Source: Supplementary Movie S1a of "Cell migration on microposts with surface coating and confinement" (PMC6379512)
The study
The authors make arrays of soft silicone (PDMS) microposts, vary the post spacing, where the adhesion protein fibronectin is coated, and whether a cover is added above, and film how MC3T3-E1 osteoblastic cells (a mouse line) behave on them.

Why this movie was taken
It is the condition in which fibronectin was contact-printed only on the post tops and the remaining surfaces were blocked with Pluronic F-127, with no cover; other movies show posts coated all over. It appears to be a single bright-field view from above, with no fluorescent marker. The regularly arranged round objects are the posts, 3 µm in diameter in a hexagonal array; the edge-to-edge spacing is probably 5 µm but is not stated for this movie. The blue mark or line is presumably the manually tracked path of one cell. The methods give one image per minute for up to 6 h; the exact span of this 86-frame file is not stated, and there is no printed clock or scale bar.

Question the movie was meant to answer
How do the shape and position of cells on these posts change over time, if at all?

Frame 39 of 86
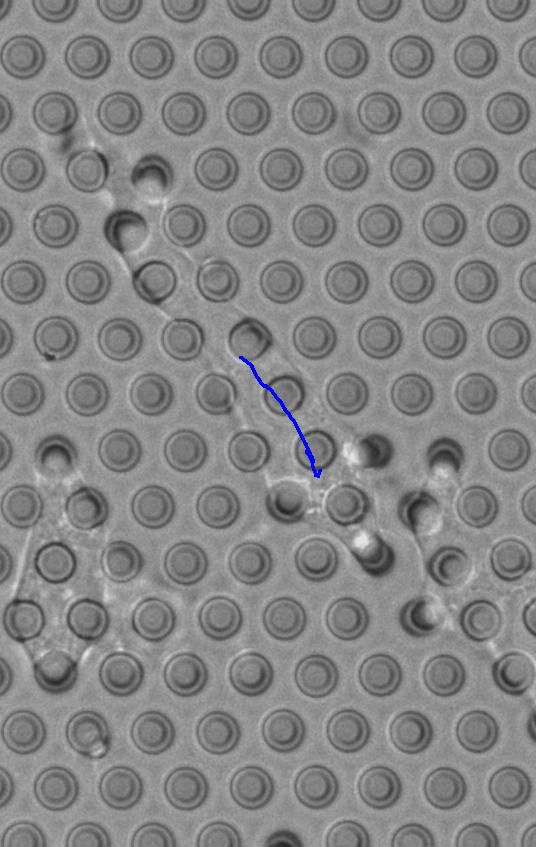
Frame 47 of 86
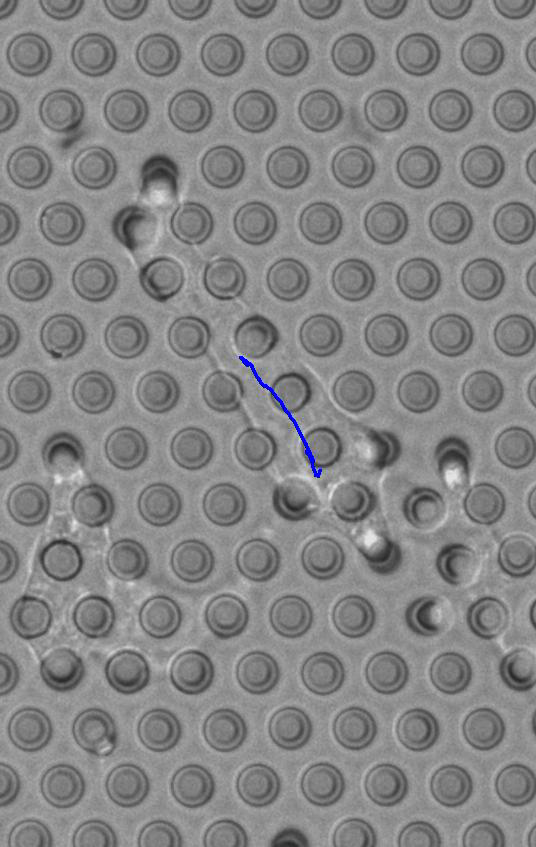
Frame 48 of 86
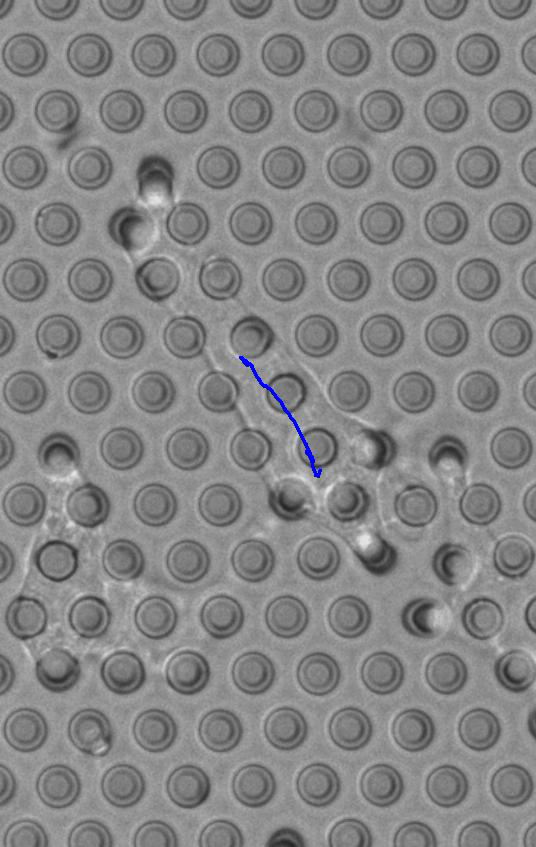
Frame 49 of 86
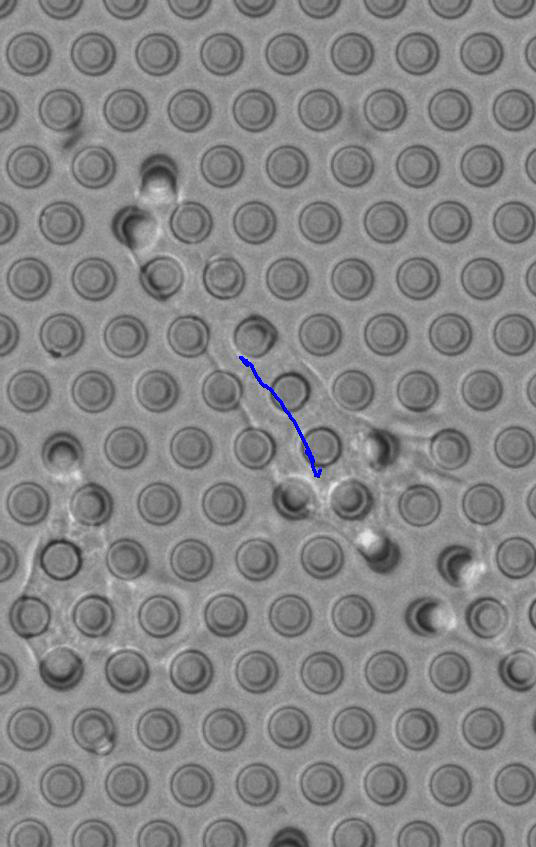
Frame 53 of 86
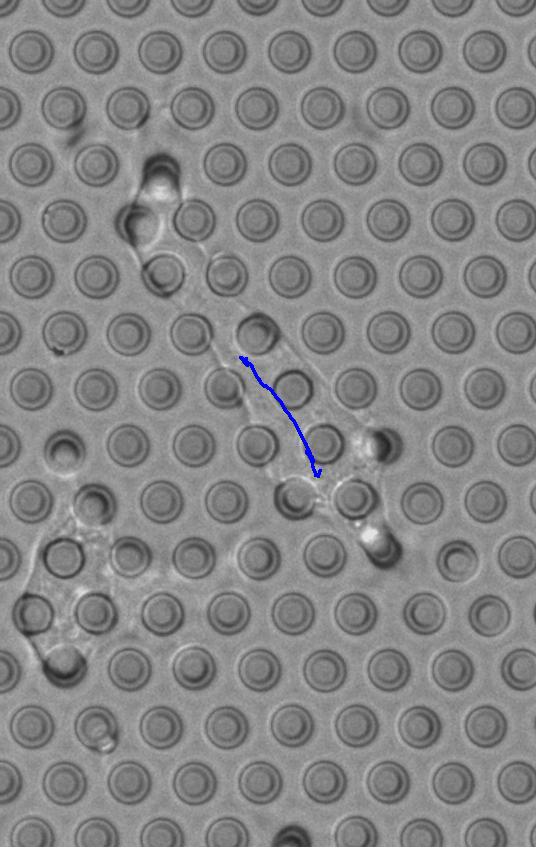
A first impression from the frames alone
Both main rear releases begin when the front touches a new top, before that top is strongly pulled. Seen: near 35-37 the front reaches new tops and a steeply bent rear post recoils before a new front post bends sharply. Near 64-66 the front spreads to the next row and a rear post starts to straighten before the new post bends, with the other rear anchors going by 66. The ends are several post spacings apart. Inference: a membrane-tension or signalling link, or regulated rear disassembly timed with protrusion, fits better than the new front anchor simply ripping the rear off. Counterexamples: front probes near 27-30 and 56-59 were not followed by release of a major rear anchor, and there are only two positive events.

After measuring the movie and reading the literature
Cell's tail lets go as front reaches onward
Twice in this movie (2 of 2 main rear releases, but only 2 of about 7 front probes) a cell crawling over tiny posts began to release a bent rear post in the same frame that its front touched a new post, which is too few events in one cell to show that the touch causes the release.

What cannot be tested comes first. At one frame per step the order of front contact and rear recoil is unresolved, and with one cell and two events neither cause nor mechanism can be tested.

What is seen: I scored every post against an unloaded-post template after drift correction. In the first event a front post was touched at frame 34 and one in the next row at frame 36. A bent rear post began to recoil between frames 35 and 36. The new front post was strongly bent only at frames 38-39. In the second event two front posts were touched at frame 64 and rear post (7,2) began to straighten in that frame. The other three rear anchors went at frame 66, when the new front post was already well bent. So 2 of 2 first-yielding anchors, but only 2 of 5 anchors in all, let go before the new post was strongly pulled.

Against a special link: about 5 of 7 front probe episodes brought no major release, and two further rear posts let go at frames 68-70 without new contact. An automatic contact detector, with no false positives on 15 empty posts, gives a circular-shift p of 0.012 for same-frame matching of the two first-yielding anchors, rising to 0.10 with a two-frame lag. Adding the later releases gives 0.06-0.25; a hand list including a probe the detector missed gives 0.038-0.45. The hypothesis also came from these events. In event 1 a neighbour was engaging a post beside the tail.

None of the five other movies clearly repeats the order. In S1d the front post changed before the release, in S2a one of three releases is close in time, S1b and S1c barely move, and S2b is too faint.

The best reading is the ordinary stretch-and-release cycle. A tug by the NEW front anchor is disfavoured for the two first-yielding posts, but older front anchors were loaded throughout, and whole-cell contraction, rear-first release and a tension signal all remain open.

The source paper states only polarised leading and retracted trailing regions for this movie, and its figures and supplement give no timing. The same group describes repeated elongation, trailing detachment, force drop at both ends and advance in these cells on similarly coated posts. Front-to-back activation through membrane tension is shown by optogenetics in other cells. What remains new is two timed coincidences, worth faster imaging over many cells.

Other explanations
1. Front-to-rear signal (protrusion raises membrane tension, activating the rear): about 12%. For: (9,1) and (7,2) start before strong bending of the new front post; (3,-1) is touched at f34, before the f36 recoil; the mechanism is shown by optogenetics in other cells. Against: about 5 of 7 probe episodes without release; n = 2; no readout.
2. Rear release first, letting the front surge: about 16%. For: order within the frame is open; in event 2 the front grows most at f65-66, while the rear lets go. Against: the f34 touch precedes event 1.
3. Front pull rips the rear off: about 8%. Against for (9,1) and (7,2): the NEW post is not yet strongly bent. For: older front posts such as (3,-2) are strongly bent throughout (D about 30-35), and three of five anchors go at f66, when (1,-2) is at 26.
4. Neighbour contact, event 1 only: about 7%. For: the neighbouring cell probes post (7,3) at f32-36 and engages it at f36-37, beside the tail. Against: no neighbour is near at f64, and its closer approach at f48-52 released no anchor.

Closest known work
PMC9814462 (opened, passages), nearest: same group, MC3T3-E1 cells on fibronectin-top, Pluronic-sided posts. Cells elongate with little advance and force rises; the trailing region detaches, force drops at both ends, the cell moves forward, and this repeats. Same: cell, substrate, cycle. What is left as new: the one-frame coincidence of first front contact with first rear recoil, in two events.
PMC9061871 (opened, passages): the same cycle between two post layers; trailing release with falling force at both ends.
PMC13279283 (opened, passages): local optogenetic Rac activation rapidly activates Rho and myosin at the opposite side, via membrane tension and mTORC2. This is the proposed mechanism, in neutrophil-like and other cells; the passages read do not treat release of rear adhesions post by post.
PMC6863396 (abstract only): rear retraction controlled by LOW rear membrane tension and caveolae in 3D matrix.
PMC7380942 (abstract only): Rho GTPase waves coordinate the two edges.
PMC11062138 (abstract only): review of 1D mesenchymal migration mechanics.
Retraction-induced spreading is background knowledge; my search did not find the original papers.

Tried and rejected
Drift and duplicated frames as causes: rejected; focus drift is unlikely because posts at the two ends change differently. First random-placement test replaced by a circular-shift test with automatic contacts, which weakens the result. Template difference alone missed the first recoil of (9,1), so dark-mass centroid and raw images were added. Other movies as replicates: different coating, few events. Cannot be run here: sub-minute order, calibrated force, many cells, optogenetic trigger.

